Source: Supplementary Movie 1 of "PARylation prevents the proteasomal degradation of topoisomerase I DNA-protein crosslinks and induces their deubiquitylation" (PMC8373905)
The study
The authors follow single molecules of topoisomerase I (TOP1), an enzyme that cuts and rejoins DNA to relieve supercoils, in live human osteosarcoma U2OS cells. They use this and biochemical assays to study how TOP1 trapped covalently on DNA is handled by the cell, and what poly(ADP-ribose) modification and the proteasome do in it.

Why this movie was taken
It is the basic description of the tracking method, in unperturbed cells with no drug. Cells were transfected with human TOP1 fused at its carboxyl terminus to HaloTag, which was labelled covalently with the dye Janelia Fluor 549 (shown in orange). The signal therefore reports tagged TOP1; the paper describes the TOP1 imaged as nuclear. Single panel, wide-field microscope with inclined laser illumination, 100x objective. The printed clock runs from 0.00 to 19.96 s; with about 500 distinct frames this suggests about 40 ms per frame (inferred; many frames in the file are duplicates). Scale bar 10 µm.

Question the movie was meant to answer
How do individual TOP1 molecules behave over time in a live, untreated cell?

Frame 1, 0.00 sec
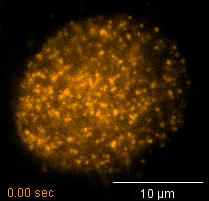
TOP1 keeps DNA from becoming overwound where polymerases and replication forks pass. The enzyme wraps around the duplex, cuts one strand by forming a covalent bond through its active-site tyrosine, lets the DNA swivel, then reseals it and leaves. In untreated cells this covalent intermediate is known to be short-lived; it becomes dangerous when resealing fails, which is the trapped state the wider study addresses. This movie asks about the baseline: how long individual TOP1-Halo molecules stay in one place, and how readily they move between chromatin and the nucleoplasm.

At the start, tagged TOP1 fills what must be the nucleus, about 19 by 17 µm, with almost none outside, as expected for a nuclear enzyme. Many molecules appear as compact spots, so they probably moved little during the roughly 40 ms exposure, consistent with chromatin binding. The haze between them probably combines fast-diffusing TOP1 with molecules out of focus. Labelling is dense, especially in the nuclear interior toward one side, so brighter patches may be several overlapping molecules; spots are better isolated near the sparser edge. No nucleolus stands out clearly, although TOP1 is often enriched there in other work. One frame cannot give dwell times, nor distinguish covalent attachment from ordinary DNA binding.

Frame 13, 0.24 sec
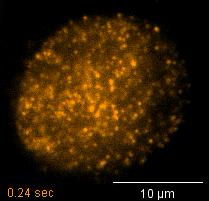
TOP1 is already showing a range of mobilities: some molecules hold their place for the whole quarter second, while others come and go within a few frames. At the sparse edge of the nucleus, an isolated spot stays put from 0.00 to 0.24 s. A free protein diffusing at about 1 µm²/s would typically wander about 1 µm in that time, so this TOP1 is probably riding on chromatin.

Elsewhere, a bright spot near the opposite, lower margin fades by about 0.08 s, and another appears near that margin by 0.16 s and remains. These changes could be TOP1 releasing and binding DNA, but movement through the focal plane, or dye blinking or bleaching, would look the same. Bright patches that build in the crowded interior from 0.08 s probably contain several overlapping molecules, so their changing shape need not mean assembly. The overall nuclear distribution holds, as expected if individual molecules exchange without net redistribution. Persistence this brief is what DNA binding would give, but it cannot say whether the strand has been cut.

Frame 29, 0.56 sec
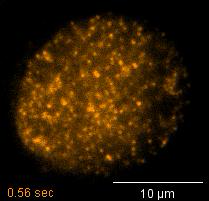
TOP1 continues to split between held and mobile behaviour, and a few molecules now give longer minimum dwell times. Near the middle of the nucleus, one spot stays within roughly 0.2 µm from 0.24 to 0.56 s, far less than the micrometre or so expected of a freely diffusing protein, so this TOP1 is probably bound to chromatin. Another, toward the sparser side, brightens by 0.40 s and then holds to 0.56 s, as expected if TOP1 settles on DNA, although dye recovery or entry into focus would look similar.

Other stays seem to end: an elongated pair of spots beside the central one weakens by 0.48 s and is nearly lost by 0.56 s, and the lower-margin spot noted earlier is gone. Release or bleaching could explain either. Broad, soft patches that form at the sparse edge by 0.56 s may be TOP1 moving during exposure, or several overlapping molecules. The interior haze is slightly weaker, perhaps from early bleaching, while the nuclear distribution persists.

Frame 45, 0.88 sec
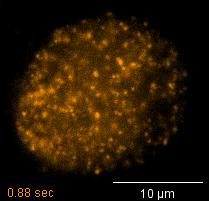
Several TOP1 molecules stay bound while others around them exchange, so the bound population looks heterogeneous in dwell time. The spot near the middle of the nucleus is seen throughout and shifts by no more than about 0.2 µm, as does one at the sparse edge. Motion this small fits TOP1 carried on jittering chromatin.

Shorter stays begin and end alongside them. Two spots brighten below the central one by 0.72 s; the nearer is already weak by 0.88 s, while the farther remains bright. An isolated spot toward the sparser side, seen to 0.64 s, is lost by 0.72 s. Brief visits could be TOP1 sampling DNA without cutting it, or quick cut-and-reseal cycles; tracking cannot separate these, and bleaching or defocus could shorten apparent stays.

The soft patch at the sparse edge gives way to a compact spot by 0.80 s, so it was probably transient crowding or motion rather than a stable TOP1 structure. Dense interior patches also reshuffle within tenths of a second.

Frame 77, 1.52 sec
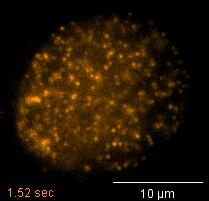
Bound TOP1 molecules continue to turn over at different rates. A bright spot just below the middle of the nucleus holds from 0.88 to 1.12 s and is gone by about 1.20 s, so this stay ends through release, loss of focus or bleaching. The compact spot that formed toward the sparse edge at about 0.8 s dims near 1.3 s but can be followed continuously within about 0.1 µm to 1.52 s, so one TOP1 has probably ridden on chromatin there for at least 0.75 s. Several others appear toward the lower margin by 1.44 s and stay to 1.52 s, as expected if TOP1 binds new sites.

In the crowded side, a patch present by 1.20 s persists to 1.52 s, about 1.5 µm long at the end. This qualifies the earlier impression that dense patches always reshuffle within tenths of a second. Several TOP1 molecules are probably held in one chromatin neighbourhood, perhaps an active or nucleolar region, though nothing here marks either. Nuclear signal has already fallen by about a third with none appearing outside, which fits fast early bleaching or dark dye states better than TOP1 leaving the nucleus.

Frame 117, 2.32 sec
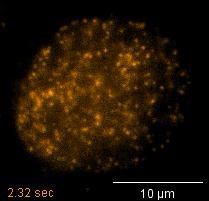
TOP1 now shows both long and short stays: a few molecules have held for about two seconds while most neighbours exchange. Toward the sparser side, one spot has kept its place within about 0.1 µm since the first tenth of a second and is still there at 2.32 s. Nearer the sparse edge, the stay begun at about 0.8 s ends abruptly at about 2.3 s. One chromatin-bound TOP1 at each site is the simplest reading, though length alone does not show a covalent link.

Other stays are shorter. Near the nuclear middle, a molecule remains within about 0.1-0.2 µm from 1.52 to 2.08 s and is lost by 2.16 s. Two lower interior spots hold for a few tenths of a second or more.

On the crowded side, the long patch seen at 1.52 s shrinks to a compact spot by 1.68 s, and a bright spot beside it is clear from 1.92 to 2.32 s. A second crowded patch near the lower margin remains, dimmer and rearranged. Repeated binding where DNA is accessible or under torsional stress could do this, but chance overlap in dense labelling is not excluded.

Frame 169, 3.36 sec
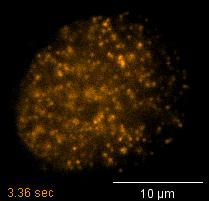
TOP1 keeps returning to, or accumulating in, some nuclear neighbourhoods while individual stays there begin and end. In the lower interior, a compact signal at 2.32 s stays occupied through 3.36 s, but spreads into a loose cluster roughly 3 µm across by 3.04 s and then splits into separate groups. This supports exchange among several molecules rather than one long-lived complex. Accessible or overwound chromatin could attract repeated binding, but dense labelling makes chance overlap a serious alternative.

The long stay toward the sparser side drops at about 2.45 s and is lost by about 2.65 s, after some 2.4 s in one place. Two shorter stays are also easy to follow. In the upper interior, one spot holds within about 0.1-0.2 µm from 2.48 to 3.04 s and has faded by 3.20 s. The central one holds from about 2.5 to 3.1 s, then halves in brightness and leaves mostly soft haze by 3.36 s. Haze could be freed, mobile TOP1, or molecules out of focus. Chromatin-bound TOP1 molecules therefore differ several-fold in how long they can be followed, though dye loss may set some of these limits.

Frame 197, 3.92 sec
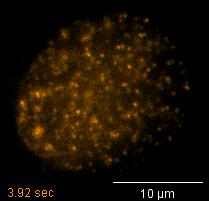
TOP1 becomes more concentrated in a few neighbourhoods near the crowded nuclear margin, while a cluster in the upper interior disperses. Near the margin, a loose patch at 3.36 s brightens by 3.76 s and is a rounded signal about 1.3 µm across at 3.92 s. A single spot here is only about 0.4 µm wide, so several TOP1 molecules probably share it; clustered binding sites or a nucleolar region could hold them, but overlap or focus could also explain it. A second site above it strengthens by 3.64 s and stays occupied.

In contrast, the bright upper-interior group splits into separate spots by 3.52 s and has largely dispersed by 3.92 s, as expected if its members were bound independently. The soft central haze also weakens, through mobility, defocus or bleaching. Toward the sparse side, a spot appears abruptly at about 3.5 s and then stays within less than 0.1 µm to 3.92 s, as expected if one TOP1 binds chromatin, although entry into focus or dye recovery would look similar.

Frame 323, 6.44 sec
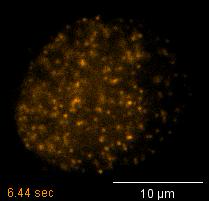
TOP1's local concentrations are proving temporary, while some single positions inside the nucleus stay occupied for seconds. The rounded signal near the crowded margin is still prominent at 4.32 s, dims by 4.76 s and is no longer distinct by 5.60 s. That weakens the idea of a nucleolar region steadily holding TOP1 there; a few molecules binding independently and then releasing, bleaching or leaving focus would explain it better.

In the upper interior, a compact signal only about 0.6 µm wide brightens to a peak near 4.5 s, then declines until it is nearly gone by 5.6 s. It is too bright for one typical spot, so several TOP1 molecules probably shared the site and were lost one after another.

Steadier holding lies elsewhere. On the crowded side of the interior, one position is occupied within about 0.1 µm from about 3.8 to 5.9 s, and another near the middle from 4.6 to 5.9 s. A third, toward the sparser side, is held from about 5.1 s to the end of this interval at 6.44 s. Single chromatin-bound TOP1 molecules would explain these, as would quick replacements. The pool remains nuclear although its signal has fallen to about 0.4 of the start.

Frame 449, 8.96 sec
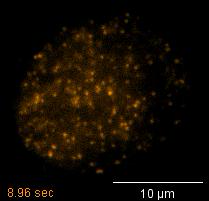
Tagged TOP1 keeps exchanging within neighbourhoods that fill and empty over about a second, while a few single positions last longer than the patches around them. Near the crowded lower margin, TOP1 gathers modestly by 7.28 s, forms a loose patch roughly 2-3 µm across at 7.68 to 8.32 s, and has largely dispersed by 8.56 s. One compact spot in it stays in place from about 8.0 to 8.96 s, so the patch was probably several independently bound molecules of which one outlasts the rest, though overlap or focus could contribute.

The position toward the sparser side, occupied since about 5.1 s, is lost abruptly at about 7.6 s after some 2.4 s. Just beyond the nuclear middle, TOP1 holds one position from about 7.0 to 8.3 s. A single chromatin-bound molecule or successive ones could explain each. At the far crowded margin, signal weakens by 8.56 s and is stronger again at 8.96 s, which favours renewed occupancy over a steady complex.

The interior haze is down to about a fifth of its starting level while compact spots remain, as expected if bleaching thins the visible pool. TOP1 is not seen accumulating outside the nucleus.

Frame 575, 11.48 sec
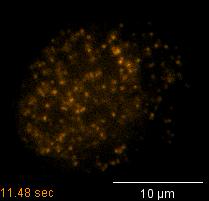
TOP1 now gives several well-resolved stays of one to two seconds while crowded groups still form and break up around them. Beside the nuclear middle, a spot appears at about 10.1 s and keeps within about 0.1 µm to the end of this interval, and near the upper margin an isolated one does the same from about 9.6 s. These are the behaviour expected of single TOP1 molecules riding on chromatin, bound covalently or not. A shorter stay near the middle, followed from about 9.5 to 10.8 s, is gone by 11.04 s. One position near the lower crowded margin has been occupied within about 0.3 µm since about 8 s, with changing brightness, so successive molecules may share it.

In the upper interior, TOP1 gathers into a bright, elongated signal at 10.64 s, still holds that position as a softer patch at 11.04 s, and leaves a dim row of spots by 11.48 s. Toward the sparser side, another site strengthens from 10.7 s, is bright at 11.28 s, and joins a loose chain roughly 4 µm long by 11.48 s. Accessible or supercoiled chromatin could favour binding there, but random alignment in dense labelling remains plausible. TOP1 overall remains nuclear.

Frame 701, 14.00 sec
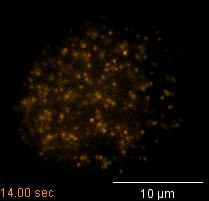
TOP1 remains in a steady state of binding and exchange, with some stays now lasting two seconds or more. The spot beside the nuclear middle that appeared at about 10.1 s vanishes abruptly at about 12.65 s, after some 2.5 s within 0.1 µm. Toward the sparser side of the middle, another appears at about 11.9 s and is still in place at 14.00 s. Just below the middle, a third position is occupied from about 11.85 s; it dims by about 13.3 s but continues, as if one of two overlapping molecules left or bleached. One TOP1 riding on chromatin fits each of the first two. Duration alone cannot tell covalent attachment from ordinary binding.

The loose chain toward the sparser side has largely broken up by 11.92 s, supporting chance proximity over a stable array. Signal at the far crowded margin strengthens from 11.48 to 11.92 s, stays high to 12.72 s, then loosens. An elongated group near the lower crowded margin persists over that period, is indistinct at 13.16 s, and has become a row of spots by 14.00 s. Accessible chromatin may favour such reoccupation, although dense labelling makes coincidence likely. The nuclear pool shows no net redistribution.

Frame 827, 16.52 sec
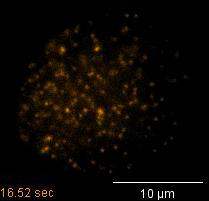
TOP1 molecules with long stays are being replaced by others, so held TOP1 neither disappears nor builds up. The two positions near the nuclear middle occupied since about 11.9 s empty at about 14.5 and 14.95 s, after roughly 2.5 and 3 s. Others begin: at the lower crowded margin, TOP1 occupies one position within about 0.1-0.2 µm from about 14.8 s to 16.52 s, and just above it a second from about 15.3 s. In the crowded interior, a third spot is clear from about 15.4 s and holds to 16.52 s. One chromatin-bound TOP1 at each site would explain this; so would repeated binding to accessible or overwound DNA. The length of these stays does not by itself say whether any strand is cut.

By contrast, a chain of spots crosses the middle of the nucleus at 14.84 s and has dispersed by 15.28 s. An elongated signal near the middle at 16.52 s was absent 0.4 s earlier, probably several molecules arriving or entering focus together. The haze is down to about a tenth of its starting level, consistent with bleaching, and TOP1 stays nuclear.

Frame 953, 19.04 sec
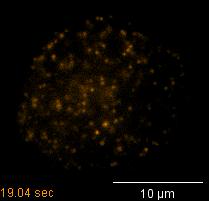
TOP1's cleanest long stays come in this interval, side by side with sites that empty and refill. Toward the sparse side, an isolated spot is in place from about 17.0 s to 19.04 s, dimmer but steady after a brighter neighbour is lost at about 17.7 s. Below the middle, two more hold within about 0.1 µm from about 17.2 and 17.6 s. In the crowded interior, the spot held since about 15.4 s ends at about 18.85 s, nearly 3.5 s later. Sharp starts and ends fit single chromatin-bound TOP1 molecules, though release and dye loss look alike.

The lower crowded margin behaves differently: TOP1 there loosens into a row by 16.96 s, is weak at 17.36 s, partly refills by 17.76 to 18.20 s and loses distinctness by 18.64 s, which favours successive binding. Nearer the middle, a signal at 18.20 s turns diffuse by 18.40 s, reforms as an elongated group by 18.64 s and is a compact spot at 19.04 s, so several molecules probably took part. A row along the upper crowded margin is strong only from about 18.4 to 18.7 s and thins by 19.04 s. A bright interior spot lasts from about 18.3 to 18.95 s.

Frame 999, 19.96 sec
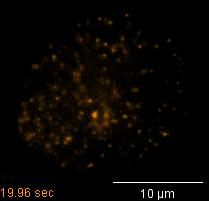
TOP1 ends the movie as it began, with some molecules held and others exchanging. Just inside the upper crowded margin, an isolated spot keeps its place within about 0.1 µm and at steady brightness from 19.04 to 19.96 s while its neighbours come and go. One TOP1 bound to chromatin is the simplest reading, but its link to DNA, covalent or not, remains unknown. Meanwhile older stays end: two below the nuclear middle are lost at about 19.5 s after roughly two seconds each, and the isolated one toward the sparse side at about 19.7 s after nearly three.

The peripheral row has largely broken up by 19.80 s, so a lasting hold at the nuclear edge looks unlikely. Below the nuclear middle, the compact spot gives way to a loose group by 19.36 s, a brighter patch at 19.52 s and a spread-out one at 19.68 s, so several molecules probably share that neighbourhood. A nearby spot present since about 19.5 s brightens from 19.88 to 19.96 s, as if more TOP1 arrives or comes into focus.

Over 20 s, TOP1 stays nuclear without progressive immobilisation, though bleaching and dense labelling could hide rare, long-lived complexes.

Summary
TOP1 relieves supercoils by binding DNA, cutting one strand, letting the duplex swivel, resealing it and leaving. In healthy cells the covalent step is known to be brief, so molecules should alternate between chromatin and the nucleoplasm. The movie fits this. At 0.00 s TOP1-Halo fills the nucleus as compact spots, probably chromatin-bound, over a haze of mobile or out-of-focus molecules. Most spots are lost from their position within tenths of a second: above chance, the matching of spots from frame to frame falls to about a third after half a second and is almost gone by 2 s. A minority stay longer, within about 0.1 µm, for 2-3.5 s (0.1-2.5, 5.1-7.6, 10.1-12.65, 11.9-14.5, 15.4-18.85 and 17.0-19.7 s). Larger gatherings, such as the rounded 1.3 µm signal at 3.92 s, are no longer distinct within a second or two. By 19.96 s nuclear signal is down to about 13% of its start, probably through bleaching, while TOP1 remains nuclear and the turnover of spots stays much the same throughout.

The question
The movie answers this well in outline. TOP1 is nuclear and heterogeneous: most molecules exchange quickly, while a minority are confined for one to a few seconds. The best evidence is isolated stays with abrupt starts and ends, such as 10.1-12.65 and 17.0-19.7 s; when the order of frames is scrambled, such long stays almost never arise by chance. The study's camptothecin-treated cell, where TOP1 is trapped, behaves differently: about 40% of spots still have a match at the same place after 100 frames (chance about 4%), against hardly any above chance here. FRAP in another human cell line likewise found 98-99% of TOP1 mobile without drug and 25-30% immobile with camptothecin (PMC13221645). True residence times and bound fractions cannot be read from this movie: dense labelling, bleaching, blinking and defocus all shorten or merge stays. Free diffusion is inferred, not followed along paths, and confinement does not separate covalent attachment from ordinary binding. One untreated cell limits generality.

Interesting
First, TOP1 signal surges at the crowded lower margin (about 8.3 and 15.5-16.5 s), where one position stays occupied from about 8 to 14.5 s. This could mark accessible or transcribed chromatin that rebinds TOP1. Confidence is low: the nuclear middle is as bright on average, and dense overlap could produce it. Sparser labelling, with nucleolar and RNA polymerase II markers, and comparison with randomised positions would test it.

Second, held TOP1 shifts by only about 0.1 µm over seconds, as if carried by chromatin. Confidence is moderate; that this involves DNA rather than another nuclear anchor is less certain. Tracking histone H2B alongside TOP1, and a DNA-binding-deficient TOP1, would test it. A catalytically dead mutant would show whether the multi-second stays need cutting.

Third, TOP1 is sparser along one side of the nucleus throughout, and that side thins faster, with isolated spots and little haze. This could reflect different chromatin, but a thinner nucleus or uneven inclined illumination is more likely. A DNA stain, a free nuclear HaloTag and three-dimensional imaging would separate these.

